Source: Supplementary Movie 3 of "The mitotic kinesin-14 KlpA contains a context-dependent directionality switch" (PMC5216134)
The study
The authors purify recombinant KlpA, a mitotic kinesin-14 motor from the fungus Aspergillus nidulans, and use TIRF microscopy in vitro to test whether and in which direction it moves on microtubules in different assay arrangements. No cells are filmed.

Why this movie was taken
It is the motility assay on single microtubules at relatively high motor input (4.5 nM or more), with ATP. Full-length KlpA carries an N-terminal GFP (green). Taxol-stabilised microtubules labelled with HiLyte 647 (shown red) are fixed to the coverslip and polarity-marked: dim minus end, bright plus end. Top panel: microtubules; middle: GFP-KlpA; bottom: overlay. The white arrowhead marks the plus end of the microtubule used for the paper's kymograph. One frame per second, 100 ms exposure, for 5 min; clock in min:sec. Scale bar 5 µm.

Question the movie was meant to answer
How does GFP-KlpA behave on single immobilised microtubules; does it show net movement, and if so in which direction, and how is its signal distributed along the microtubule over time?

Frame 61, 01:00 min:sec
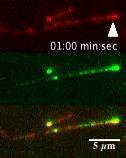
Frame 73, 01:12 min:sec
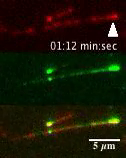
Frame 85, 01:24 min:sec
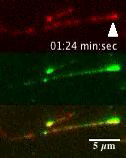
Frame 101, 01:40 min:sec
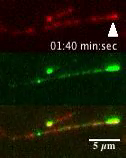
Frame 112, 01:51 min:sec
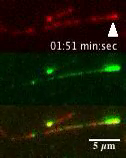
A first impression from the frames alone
A bright KlpA particle makes a long, one-way minus-end-directed run on the same microtubule that carries KlpA to the plus end. Seen: a compact bright GFP-KlpA particle appears at about 00:55 and moves steadily away from the arrowhead-marked plus end for about 7 µm or more, reaching its final position by about 02:28. It pauses briefly but never clearly backsteps, while patches nearer the tip still move plus-endward. Known: kinesin-14 motor domains are usually minus-end directed, and clustered kinesin-14s can be processive. Inference: direction may depend on how each KlpA assembly engages the track. Tails held within a cluster, or bound to a small unseen tubulin fragment, would leave only motor domains on the lattice, much like a gliding geometry. This is one particle, so an aggregate artefact is possible.

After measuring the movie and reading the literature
Bright KlpA clump walks backwards: already reported
One bright clump of the motor KlpA really does travel 7.6 µm towards the microtubule's minus end while most of the motor streams to the plus end, but the authors marked this very run with an arrow in their figure and called it an aggregate.

KlpA is unusual for a kinesin-14 because single full-length dimers walk to the plus end. In this movie one bright particle does the opposite, as the first reader said. The tests that would settle why (photobleaching steps, no-ATP control, tubulin co-imaging) cannot be run on these files, so cause stays inferred.

What is seen: the particle appears on the shaft between frames 55 and 56, moves 7.6 µm away from the marked plus end at a mean 79 nm/s, and rests from about frame 148 to the end. None of 83 steps goes backward by more than 0.16 µm, and displacement is ballistic. Fixed landmarks exclude drift. The reported pauses are only slower stretches. Its contrast is about 102 grey levels, against 8-19 for the ten best plus-end streaks.

A preformed multi-motor assembly is therefore the best reading. The KlpA motor-neck core is minus-end directed in gliding, and two bright tailless particles in Movie 8 run minus-ward at 332 and 361 nm/s. A second bright full-length runner occurs in Movie 9: 11.8 µm at 213 nm/s, slower than the cargo microtubule ahead of it and without red signal. I had first dismissed that spot as cargo-linked; the measurement says it is not rigidly so. None was clear at low input in Movie 4.

The first reader's mechanism, tails held off the track as in gliding, fits direction. Speed is mixed: this particle is about four times slower than gliding, but the Movie 9 one is not, so no general tail-drag rule follows. A hidden tubulin fragment is untested here because the red panel is nearly a still.

It is not new. Fig. 2b is the kymograph of this microtubule, with a white arrow on this run, and the text calls such particles aggregates because they are brighter. The tail model is also the paper's own. Clustering is known to give kinesin-14 HSET processive minus-end runs.

One small point is left: a single dim minus-end run at frames 231-256, 262-270 nm/s, no brighter than plus-end runners. It passes a test narrowed after the fact, is marginal in a wider one, and is faintly visible, unmarked, in Fig. 2b. It may be a small oligomer. Dilute full-length movies with calibrated brightness would settle it.

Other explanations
1. KlpA tail-bound to a small unseen tubulin piece, about 8%. For: HSET does this with soluble tubulin (PMC6037785). Against: no free tubulin in the motility buffer described, and the Movie 9 runner has no red above background, though HiLyte-labelled or unlabelled pieces would not show there. In this movie the red panel is nearly a still, so co-transport cannot be tested.
2. Single dimer in an altered state, about 3% for the bright particle. Against: brightness. Open for the dim run.
3. Contaminant motor, about 1%. Against: protein is affinity purified from E. coli, which has no kinesin or dynein (established knowledge); the gel in Fig. 1b shows one dominant band with faint minor ones.
4. Drift, focus or codec artefact, under 1%. Against: fixed landmarks; same trace in the published kymograph.
5. Diffusion, under 1%. Against: MSD and no large backsteps.

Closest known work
PMC5216134 (source, opened): the same particle, arrowed and called an aggregate, and the same tail-based model of direction. Nothing is left as new for the assigned finding except its measured speed.
PMC6037785 (opened by passages): multi-motor HSET-tubulin clusters and quantum dots with about 2-3 HSET motors, with or without tail, run processively and dwell at minus ends. Same: kinesin-14 clustering gives minus-end runs. Differs: single HSET dimers diffuse, KlpA dimers walk plus-ward.
PMC11055046 (abstract passage only): model of KlpA direction; a neck-stalk linker turns KlpA minus-ward on single microtubules.
PMC5992172 (abstract only): tail slippage slows Ncd from 270 to 60 nm/s between microtubules.
PMC9474454 (abstract only): anchoring position sets kinesin-14 direction.

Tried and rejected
Corrected: I first dismissed the Movie 9 spot as cargo-linked. It moves 1.32 px/s while the cargo moves 1.5 px/s (edge 1.47-1.52, cross-correlation 1.5), and its gap to the cargo edge grows from about 8-11 to 14-21 px, so rigid attachment is rejected. A 20-grey-level edge threshold was unusable.
Narrowed: I first read the slow speed as tail drag. The 213 nm/s Movie 9 runner speaks against drag as a general feature of full-length aggregates.
Also tried: point tracking of the dim run failed; the first null was marginal. Loss of signal as loss of subunits: untestable, since bleaching, TIRF height and scaling also act. Neighbouring blob as source: not supported. Red co-transport: panel nearly static.

